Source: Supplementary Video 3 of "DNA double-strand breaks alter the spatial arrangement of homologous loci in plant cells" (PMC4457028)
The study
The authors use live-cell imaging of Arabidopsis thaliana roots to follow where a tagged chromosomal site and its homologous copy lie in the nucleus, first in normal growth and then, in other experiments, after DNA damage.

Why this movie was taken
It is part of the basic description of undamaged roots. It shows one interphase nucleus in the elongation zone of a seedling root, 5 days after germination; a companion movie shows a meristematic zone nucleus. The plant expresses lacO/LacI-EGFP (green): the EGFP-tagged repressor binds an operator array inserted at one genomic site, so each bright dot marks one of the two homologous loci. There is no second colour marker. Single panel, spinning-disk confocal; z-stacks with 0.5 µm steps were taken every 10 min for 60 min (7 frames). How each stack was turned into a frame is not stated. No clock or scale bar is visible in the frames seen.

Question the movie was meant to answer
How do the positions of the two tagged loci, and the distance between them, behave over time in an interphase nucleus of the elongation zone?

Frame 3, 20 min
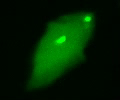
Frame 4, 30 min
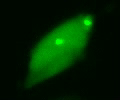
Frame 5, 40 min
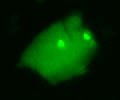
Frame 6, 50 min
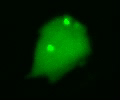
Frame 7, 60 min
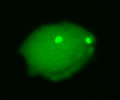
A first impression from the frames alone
The nucleus switches from a taut spindle to a shorter, many-cornered body, and large swings begin at the same time. Seen: from 0 to 30 min the nucleus repeatedly returns to a spindle, with its long axis and the line joining the loci holding roughly the same direction. Between 30 and 40 min it shortens and broadens, does not recover, and from then on its contents swing by tens of degrees between frames. Known: plant nuclei are shaped and moved by actin and myosin acting through envelope linkers. Inference: a pull along the long axis may have been lost or moved, so that one event removed both the spindle shape and the restraint on rotation. A light or mounting stress response, or a roll that shows another face, could look similar. The notes describe the shape change and the turns, but not their shared onset as a possible release.

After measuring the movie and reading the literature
Root nucleus looks rounder, then turns
In the one elongating-root nucleus filmed, a long pointed outline became about a quarter shorter and rounder after 30 minutes, and its contents then turned by tens of degrees between frames; flat images cannot say whether it tumbled, changed shape, or was released from a pull.

What decides between a tumble, a change of shape and a release cannot be tested here: there are no z-stacks and no actin or envelope marker, and the case is one elongation-zone nucleus (1 of 1 filmed).

The nucleus lies in the elongation zone of an Arabidopsis root, where nuclei are larger than in the meristem and often pointed. The first reader saw it lose its spindle form after 30 minutes and begin to swing, and suggested that one release caused both.

Most of the observation survives. The outline's long axis was 81-89 pixels through 30 minutes and 65-71 afterwards, and the length-to-width ratio fell from 1.8-2.6 to about 1.3, at every threshold tried. The line joining the loci turned by at most 11 degrees per interval before, then by 19, 43 and 60 degrees. Whole-image registration agrees and recovers imposed turns, although the middle late turn is loosely fixed. Three late turns exceeding three early ones has a chance of 1 in 20, for a split picked afterwards. Corners were present from the start, the nucleus was as wide at 10 minutes, and length was already declining.

A dim spot beside the edge locus serves as a third landmark. Its angle to the locus line was about 125 degrees in the first three frames and 64-78 in the last three. A rigid turn in the image plane misfits these landmarks by about 2 pixels; a rigid turn in depth fits to 0.24. That favours a roll or tilt only weakly: 1 of 12 randomly deformed sets fitted as well, adding the outline centre left the fit at the edge of what rigid bodies give, and the fitted tilts were unstable. The loci also came closer in projection at the switch, but they were nearly as close at 10 minutes, in a spindle. The notch at 40 minutes is real deformation.

I lean towards a tumble in depth with ordinary flexing, at about 0.45. True rounding stays a strong rival. A release is not excluded, but nothing shows tension: isolated nuclei keep their spindle even after treatments against actin, and myosin XI-i mutants have rounder nuclei that move more slowly.

The companion interphase movie shows a round meristem nucleus that barely turns and cannot test this. The paper says morphology 'drastically changed' without measuring it; its stills show spindle, round and cornered nuclei together, and its other figures do not bear on it. A review already states that root nuclei change shape as they move. What remains new is a shared onset, seen once.

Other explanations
(a) True in-place rounding or deformation, with a rounder body turning more freely, about 0.25. For: real outline changes; internal deformation could also shift the landmarks, and a check cannot exclude it. Against: not needed for the outline sizes. Needs z-stacks.
(b) Release of a pull along the long axis (first reader), about 0.15. For: shortening and larger turns share an interval; SUN, WIP, WIT or myosin XI-i mutants have rounder nuclei. Against: myosin XI-i mutant nuclei move more slowly, not more freely; isolated nuclei keep the spindle, also after treatments against actin or microtubules; length fell before the event. No test possible: no actin or envelope marker.
(c) Light or mounting stress, about 0.1. Hyperosmotic stress alters root-tip nuclear shape. No low-light control; signal does not fall.
(d) Alignment or splice artefact, about 0.05. Images were analysed with LP StackLine, whose action is not described. Rotating frames could mimic swings but not shorten outlines or change landmark geometry.

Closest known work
Nearest opened: PMC8222917, review of plant nuclear shape: 'In roots, the nucleus moves actively while changing its shape', citing Chytilova 2000 and Tamura 2013. Same: flexible shape with movement in Arabidopsis root nuclei. Left as new: only that larger turns and loss of the spindle outline shared one interval, in 1 nucleus; the passages I read do not describe that.
PMC14952, Chytilova 2000: tried, not available, so whether it describes rotation is unchecked. 
PMC3982112 (opened, keyword passages): review of nuclear movement; 'rotat' gave no passage. 
PMC6682680 (opened, keywords only): same group's later RAD54 paper, no relevant passage. 
PMC13200780 and PMC10540737: seen as search openings only. All ten searches returned no title or opening describing a joint onset.

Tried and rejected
Many corners as a new state: rejected, solidity unchanged. Broadening as new at 40 min: rejected, frame 2 as wide. Rigid in-plane rotation across 30-40 min: rejected, vectors turn oppositely and planar fit misses by 1.97 px. Rigid ellipsoid and rigid landmark fit as proof of a roll: rejected, underdetermined or matched by 1 of 12 deformed sets. Fitted tilt angles: discarded as unstable. Signal loss: rejected. First locus detection in Video 2 picked neighbours; redone, frame 5 still fails.

